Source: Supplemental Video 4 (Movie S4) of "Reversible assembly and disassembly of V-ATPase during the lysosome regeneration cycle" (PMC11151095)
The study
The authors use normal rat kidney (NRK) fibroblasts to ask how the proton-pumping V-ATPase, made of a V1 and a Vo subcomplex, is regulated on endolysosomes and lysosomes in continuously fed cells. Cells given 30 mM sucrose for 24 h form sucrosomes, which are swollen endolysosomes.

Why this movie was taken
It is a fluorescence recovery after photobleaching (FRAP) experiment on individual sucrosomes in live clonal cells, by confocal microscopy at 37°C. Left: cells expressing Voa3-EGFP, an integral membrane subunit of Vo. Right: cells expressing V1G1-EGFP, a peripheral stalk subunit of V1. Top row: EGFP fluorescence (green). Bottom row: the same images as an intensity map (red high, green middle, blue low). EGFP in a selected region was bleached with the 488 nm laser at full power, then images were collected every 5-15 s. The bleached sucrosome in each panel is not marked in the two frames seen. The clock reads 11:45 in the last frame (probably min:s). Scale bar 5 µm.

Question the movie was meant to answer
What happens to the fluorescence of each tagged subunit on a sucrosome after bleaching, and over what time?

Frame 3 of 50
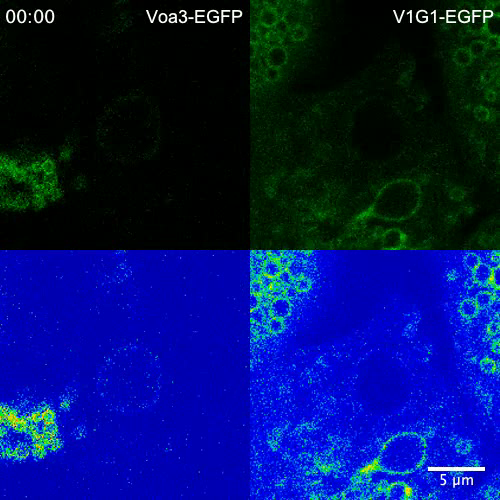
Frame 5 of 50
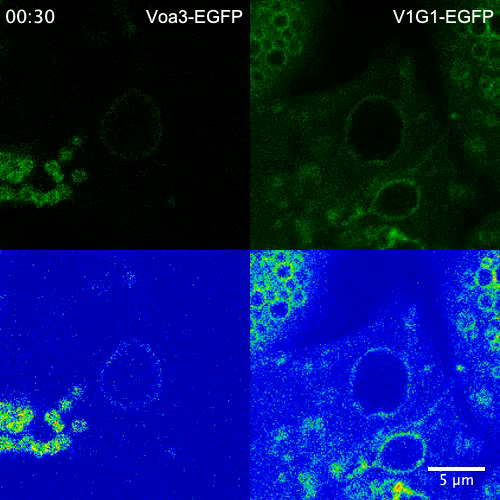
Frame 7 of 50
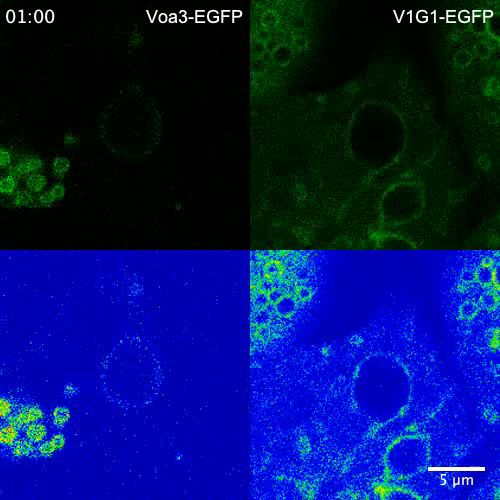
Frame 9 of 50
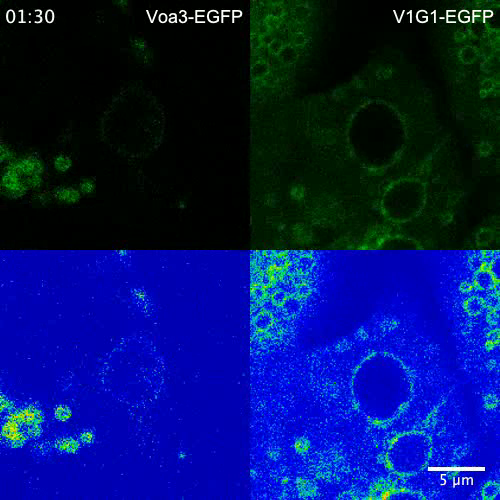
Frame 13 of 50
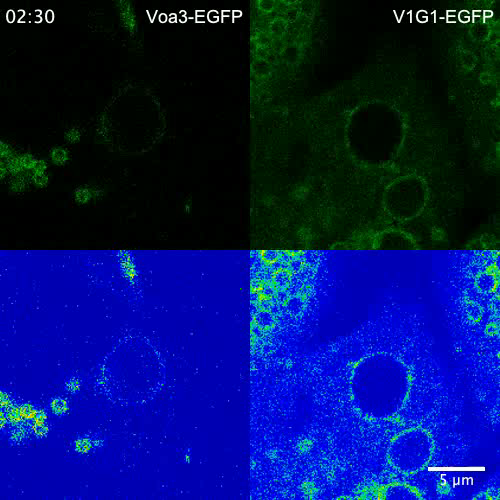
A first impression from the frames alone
V1G1 returns in a fast step, then climbs slowly for minutes. In the frames, a thin rim is present by 0:30, then strengthens until about 8:30, long after the nearby haze has mostly refilled. Two phases could mean two V1G1 populations: weakly or newly bound copies that exchange in seconds, and copies whose replacement waits for bound V1 to leave Vo. It could also be one slow population seen on top of cytosol refilling. The Voa3 ring stays faint, so membrane delivery is a poor explanation for the rise. The two-population idea is inference.

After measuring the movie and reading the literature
Pump part may return slower than reported
In the one bleached organelle shown, much of the quick return of a proton-pump part at its edge is surrounding fluid refilling, and the extra signal on the membrane takes roughly four to eight minutes to reach half its starting value, depending on how background is removed.

What is missing comes first. There is one bleached V1G1 sucrosome in the files (1 of 1), no soluble EGFP control, no second V1 subunit and no sampling faster than 15 s. The claim covers this organelle only.

The two-step shape is real. V1G1 is part of the pump half that can leave the membrane. Its raw rim signal falls from 79 to 17.5 units, jumps to 30 in one frame, and climbs to 64 at 9:30 before falling to 54. The surrounding cytosol was bleached too, to 56%, and is back to 82% in that same frame; its rise equals about 44% of the raw rim rise in the first one to two minutes. After subtracting cytosol, a small step remains (2.5 to 8.2), then a slow climb. The Voa3 ring is flat and an unbleached neighbour nearly so.

Are there two bound populations? This cannot be told. One pool fed by the measured cytosol misses the first post-bleach frame, and adding a fast pool improves the fit by 2.9 AICc, which simulated one-pool data rarely reach. I tested whether a cytosol gradient in that frame could explain the miss; the cytosol is flat there, so it does not. That favours a fast pool. But without this one frame, one pool is preferred, and the test would usually miss a 20% fast pool anyway.

The better supported part is slowness, with a wide range. Half of the pre-bleach value is reached at 105 s for the raw rim and 450-510 s for the excess under the standard definitions. Two other corrections, a half-lumen baseline and division by the neighbour, give 225 and 255 s. All are later than the raw value. The paper gives ~45 s from peak intensity, and its plots stop at 300 s and 6 min. My raw values match its curve. If the cytosol share is the same in its organelles, its mean at 6 min is about 47% bound recovery, an assumption. Against generality, its means look flatter after 3 min than this movie.

The late minutes are mixed: bright patches and docked bodies appear on the rim, dim sectors gain unevenly, and signal falls after 9:30. Fusion or focus may contribute.

The paper's conclusion that V1G1 exchanges while Voa3 does not still stands. What sets the slow step is untested. Of the papers opened, the source is nearest; what is left as new is the split between cytosol and membrane signal. Bodzeta 2017 could not be opened. Correcting for a free pool is ordinary practice, so novelty is modest.

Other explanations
1. Two bound V1G1 populations (first reader), about 25%. For: step above cytosol in all three bands, AICc gain 2.9, flat cytosol at frame 3. Against: it rests on one frame; without frame 3 one pool is preferred (84.3 against 86.6). Power is low: a simulated 20% fast pool reaches the observed gain in 10-19% of runs, a 40% pool in about 50%.
2. Delivery by fusion, docking or tubules as main cause of the slow rise, about 10%. For: patches after about 8 min, the fall after 9:30, uneven sectors. Against: the climb is present from 1 to 5 min and the dim sectors gain overall. The flat Voa3 ring is another organelle in another cell and cannot exclude fusion here.
3. Focus or gain change, about 3%. The neighbour's mean excess is near flat, though noisy (SD 2.8), and its 5-9:30 slope is 0.75 +/- 0.46. The fall after 9:30 may be focus.
4. Reversible EGFP darkening, about 2%: Voa3 changes by at most 3-4% of pre-bleach.
5. Optical blur of refilling cytosol contributes to the raw step; its part in the excess is untested without soluble EGFP.

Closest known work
Nearest opened: PMC11151095 (source). Same: V1G1 recovers, Voa3 does not; raw curve matches mine. Left as new: separating the cytosol share from rim excess, and the minutes-long course beyond the plotted window, in 1 organelle.
Bodzeta et al. 2017, Cell Rep: NOT opened, known only through the source: V1 exchange on synaptic vesicles, reduced by NH4Cl and bafilomycin. Whether it reports slow or immobile fractions is unknown and could remove the novelty.
PMC12527914, PMC13534531, PMC12776041 (opened by keyword): mammalian RAVE and V1-Vo assembly; no FRAP passage returned.
PMC9385660 (keyword): mTORC1 and V1 recruitment; no FRAP passage returned.
PMC10001230 (keyword): cites Bodzeta only.
PMC2796722: VatM-GFP retrieval by vesicles in Dictyostelium, not V1 exchange.
PMC6397226 (abstract only): non-specific contributions distort membrane FRAP; same caution, other system.

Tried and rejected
Frame-2 trace on the overlay circle, masked and redone. A check reloaded the old frame-2 trace, so its f2 rows and step-baseline line are wrong; redone in a check. Claim that a frame-3 cytosol gradient explains the step: tested and rejected. Claim that one pool fits all but frame 3: withdrawn, residuals are autocorrelated. Claim of a climb to the end: withdrawn, excess falls after 9:30. Single half-time of about 8 min: widened to about 4-8 min. 2-exp beats 1-exp by only 2.6 AICc on excess against 17.6 on raw rim, so much of the two-step look comes from cytosol. The neighbour's frame-1 trace is unreliable. S1 and S3 viewed, no bleach; S3 shows net V1G1 gain over minutes after fusion, not exchange. Linear display is supported by agreement with Fig 5D, not proven; compression limits dim signal.

